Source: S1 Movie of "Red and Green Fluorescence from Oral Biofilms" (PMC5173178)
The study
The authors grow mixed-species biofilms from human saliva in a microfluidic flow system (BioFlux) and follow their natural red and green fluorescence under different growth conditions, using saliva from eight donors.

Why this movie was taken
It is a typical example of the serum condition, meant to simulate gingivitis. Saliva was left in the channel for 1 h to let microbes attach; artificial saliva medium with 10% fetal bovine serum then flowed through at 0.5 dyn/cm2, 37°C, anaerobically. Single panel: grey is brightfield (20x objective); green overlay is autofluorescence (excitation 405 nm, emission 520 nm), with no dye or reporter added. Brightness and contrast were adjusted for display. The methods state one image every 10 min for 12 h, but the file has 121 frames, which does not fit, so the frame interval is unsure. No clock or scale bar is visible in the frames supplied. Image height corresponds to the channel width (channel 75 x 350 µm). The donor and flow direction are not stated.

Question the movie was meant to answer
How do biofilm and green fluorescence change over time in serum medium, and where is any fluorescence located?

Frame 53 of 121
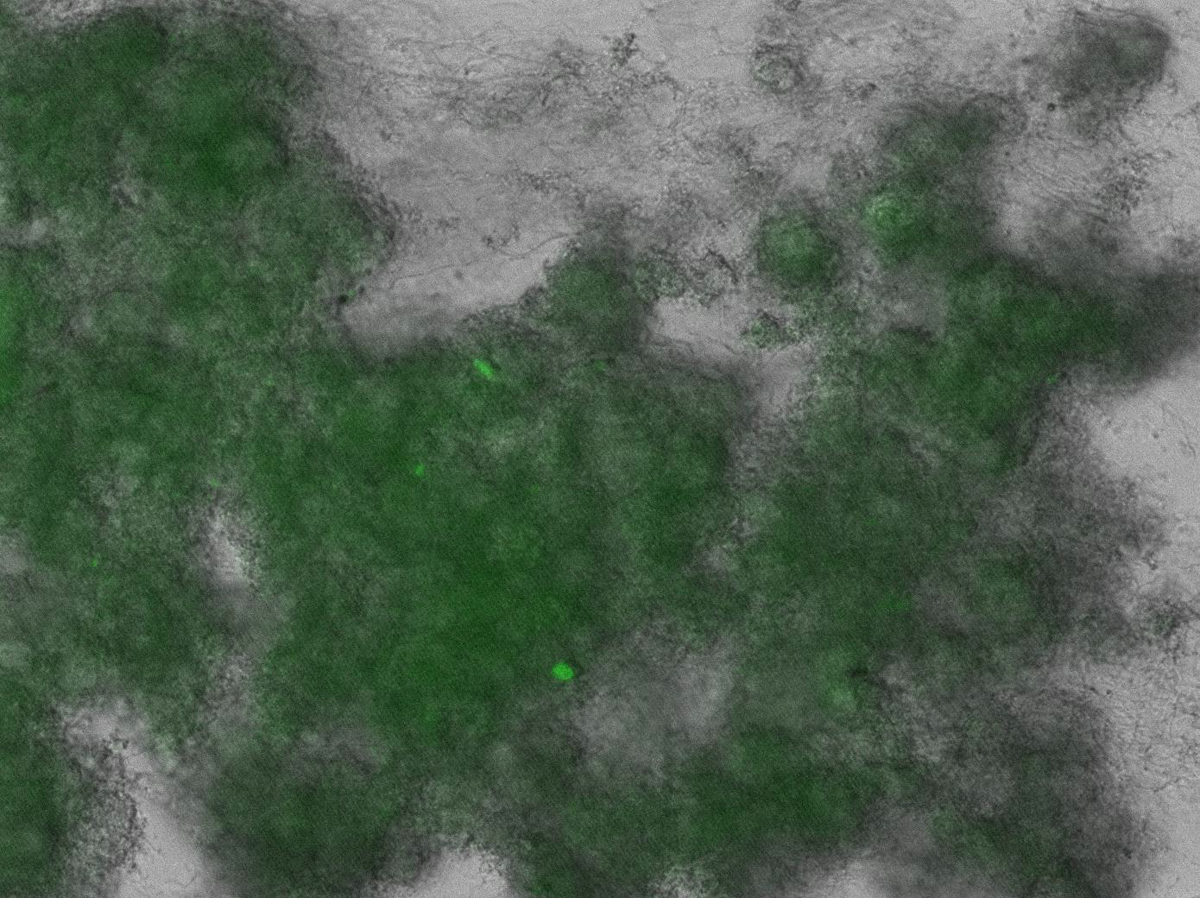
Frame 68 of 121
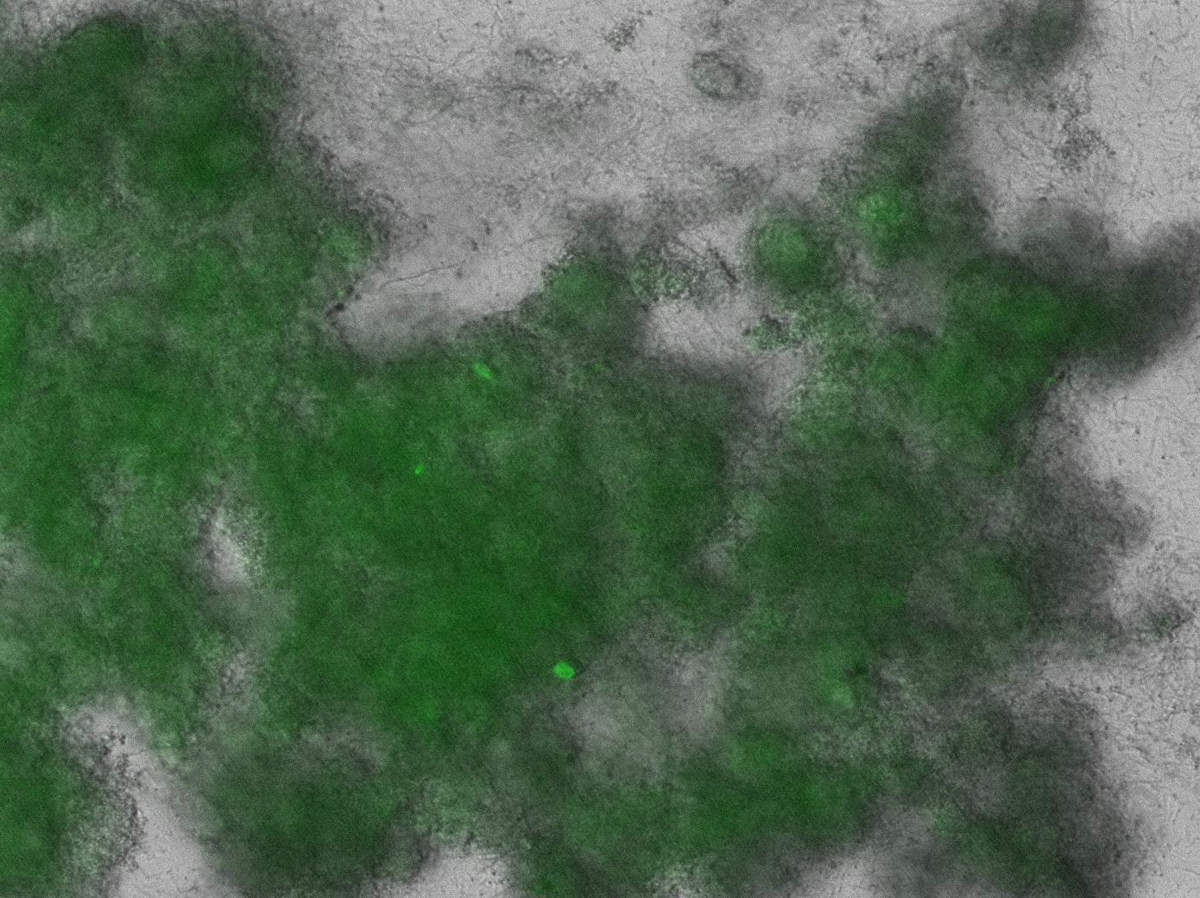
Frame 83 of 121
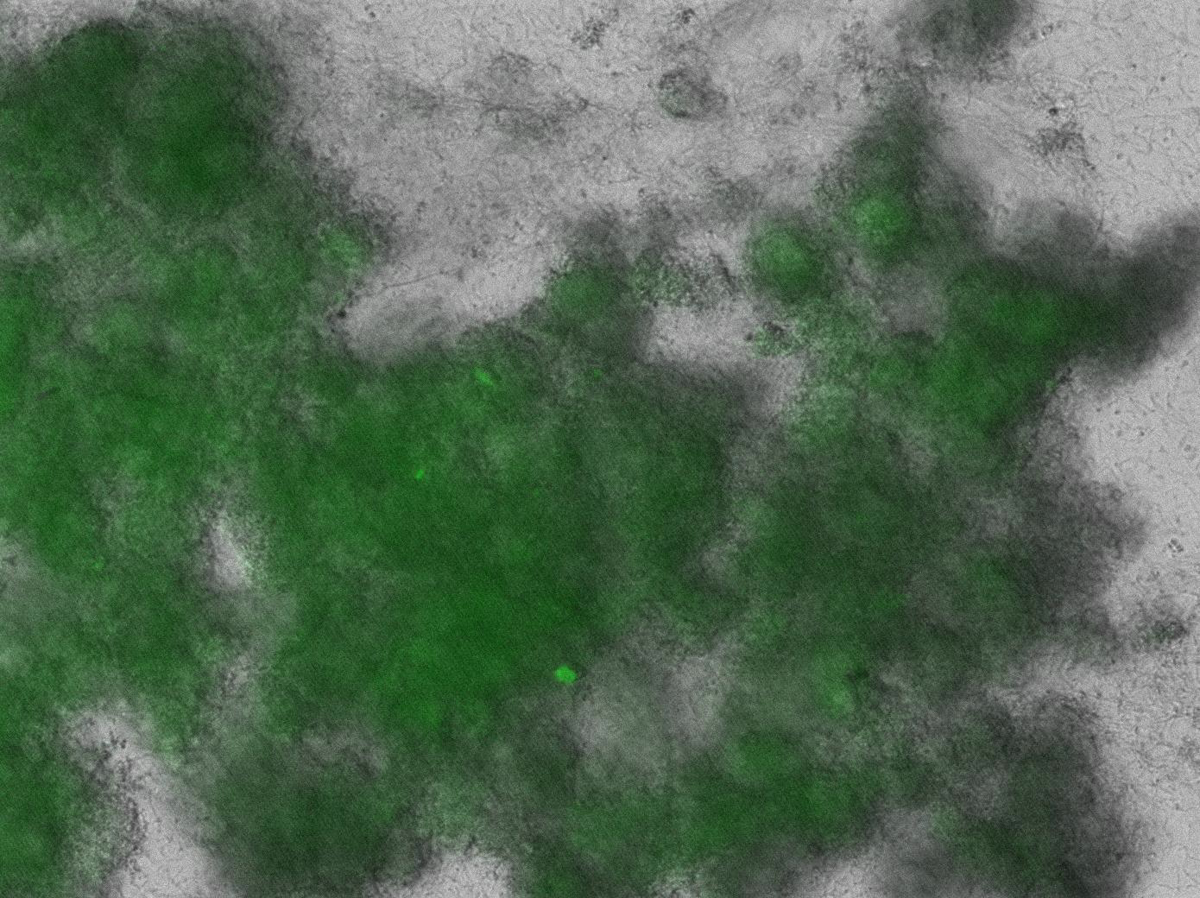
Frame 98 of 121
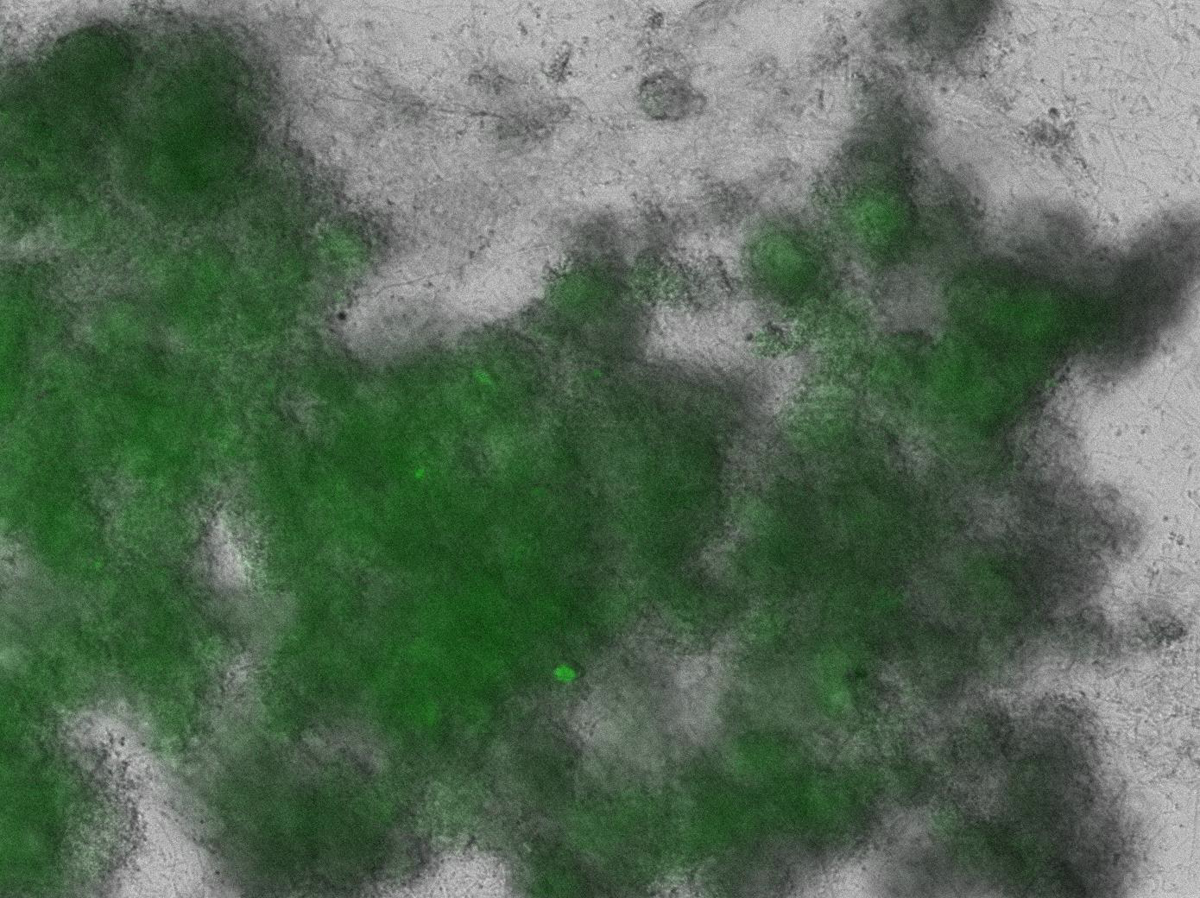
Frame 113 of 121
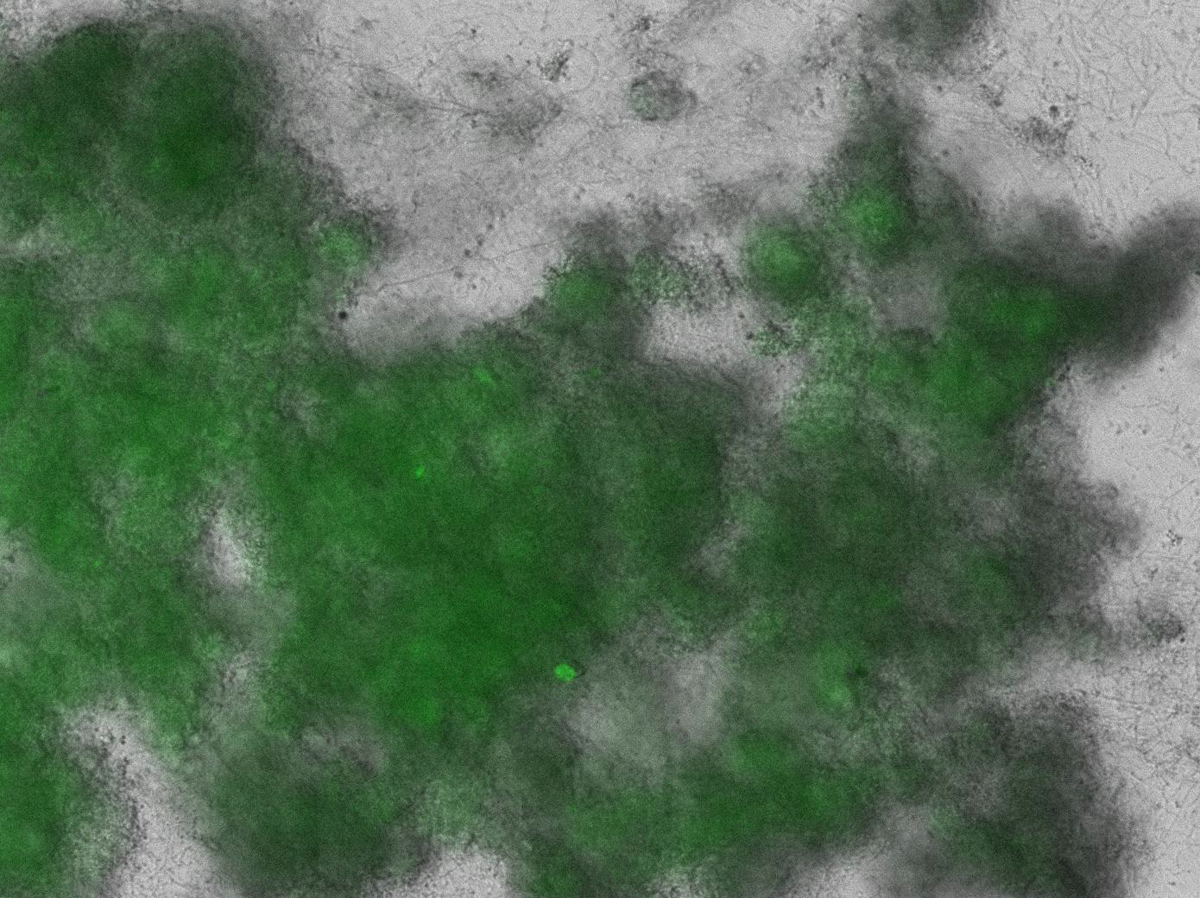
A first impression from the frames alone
Loose material creeps upstream and slows down for much of the movie. Seen and noted: the round clump moves about 23, 14, 8 and 5 µm upstream in successive 15-frame intervals, while raft landmarks barely shift. Drag from the inferred forward flow cannot do this. Inference: viscoelastic relaxation of filaments stretched during the frame 38 slip fits the decay and the unequal movement. Fading backflow around the plug or active contraction of the tangle are alternatives. Such long recoil would give a tracer-free readout of biofilm mechanics.

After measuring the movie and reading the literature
Loose plaque threads shrink upstream for hours
In one movie, after a slab of mouth biofilm jams in a narrow channel, the loose threads and clumps beside it draw back about 20 to 55 micrometres against the original flow direction over roughly eleven hours; slow shortening of stretched material is the likeliest cause but is untested.

The cause cannot be settled from this file: flow was not measured, and the motion did not recur. It is present in one of three independent fields; S3 and S5 show no comparable retreat either straight after jamming or over 30 frames, in tests that readily detect S1, though they lack a similar free bundle. S2 is the same field.

Within S1 the motion is real. After the raft lodges at frames 38-39, all five well-tracked lane and edge features move back towards where the raft came from. The round clump retreats 22, 13, 7 and 4 µm in successive 15-frame intervals, matching the first reader; the edge clump travels 55 µm in total. None of 68 steps after frame 53 goes downstream by more than half a pixel. The raft interior hardly moves, so this is not drift. Displacement grows along the lane and dies away inside the raft, and lane features come 6-16% closer together, as in a network shortening towards an anchor.

The proposed history is only partly right. Retreat after the slip had nearly faded by frame 48. At frames 49, 51 and 53 the lane was thrown downstream by up to about 8 µm and sprang back by the next frame, the raft staying still. Elastic response is therefore seen; that flow bursts caused it is inferred. From frame 54 retreat resumed, held a plateau, and slowly faded. The simplest reading is that forward drag fell as the plug tightened and stretched threads shortened; the paper notes that these channels clog. But the frame-38 slip cannot be the sole store of strain: the round clump gained about 23 px relative to the raft between frames 38 and 40, then ended 111 px upstream of its frame-38 place. Earlier unseen stretching, active shrinkage or weak backflow on a tethered network must be considered. Decay constants of 14-40 frames differ between features, so they give no material constant.

Fig 5 shows this field, and its '6 h' and '12 h' panels match frames 36-37 and 71-72 by eye. Frames are thus about 10 min apart, the file runs to about 20 h, and the retreat lasts about 11 h. S1 Fig stops at 12 h and plots only intensity.

The paper does not report the motion. Recoil of stretched bacterial streamers when flow stops is published, and 18 min is the relaxation time used in models. What remains is one slow, oral example without flow measurement, killed control or replicate; it cannot serve as a mechanics readout.

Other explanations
1) Active or chemical shrinkage of the tangle (matrix contraction, chain reorganisation, growth), 0.22. For: overshoot, plateau, hours-long time. Against: a fast elastic response is seen; S3/S5 mats do not shrink. Not excluded; needs killed biofilm.
2) Weak fading backflow pulling a tethered network upstream, 0.18. For: no tracer or pressure record; every one of 68 late steps is upstream or near zero; tethering could also give a graded field. Against: no reversal is independently seen, and falling forward drag suffices. Not excluded; needs beads.
3) Breaking or remodelling of downstream tethers, 0.08. For: filaments run downstream from the edge clump at frames 40-60; small joint upstream step at frame 94. Against: mostly smooth motion.
4) Stage drift, focus or display artefact, 0.02: raft interior fixed, field non-rigid, three of five floor specks fixed. Vertical jitter of a few px exists and was subtracted.

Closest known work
Nearest: PMC4997318 (opened at passages): Pseudomonas streamers stretched by creeping microchannel flow recoil when flow is stopped or reduced, showing residual elasticity. Same: stretched suspended bacterial filaments pull back when drag drops. Differs: imposed flow change, bead tracers, other species. Left as new: only an apparent hours-long retreat in one oral microcosm, with drag unmeasured.
PMC8352988 (opened at passages): model using the common 18 min biofilm relaxation time (from Shaw 2004, not read). Here fitted constants are 14-40 frames, about 2.3-6.7 h at 10 min per frame, but these are not material relaxation times since drag is unknown.
PMC9544383 (opened at passages): simulated loading and unloading with instant recovery, slow recovery and residual strain; millisecond model.
PMC4538384 (not opened; abstract): fast floc streamers. Searches 30-33, 35, 36 returned no slow upstream retraction in oral biofilm.

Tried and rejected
Rigid drift: rejected. One exponential from the frame-38 slip: rejected (retreat nearly fades by 48, pulses at 49-53, plateau afterwards). Shared decay time: rejected (14-40 frames). S2 as replicate: rejected, same field. Late repeats of the downstream jumps: none in 68 steps. Recoil just after jamming in S3/S5: not found. Locating edge clump, patch and tower in frame 38: failed (r about 0.43), so the overshoot test rests on one clump and one raft landmark (r 0.75 and 0.61). Floor specks as flow tracers: two of five failed to match. A stop or reversal of flow could not be shown.

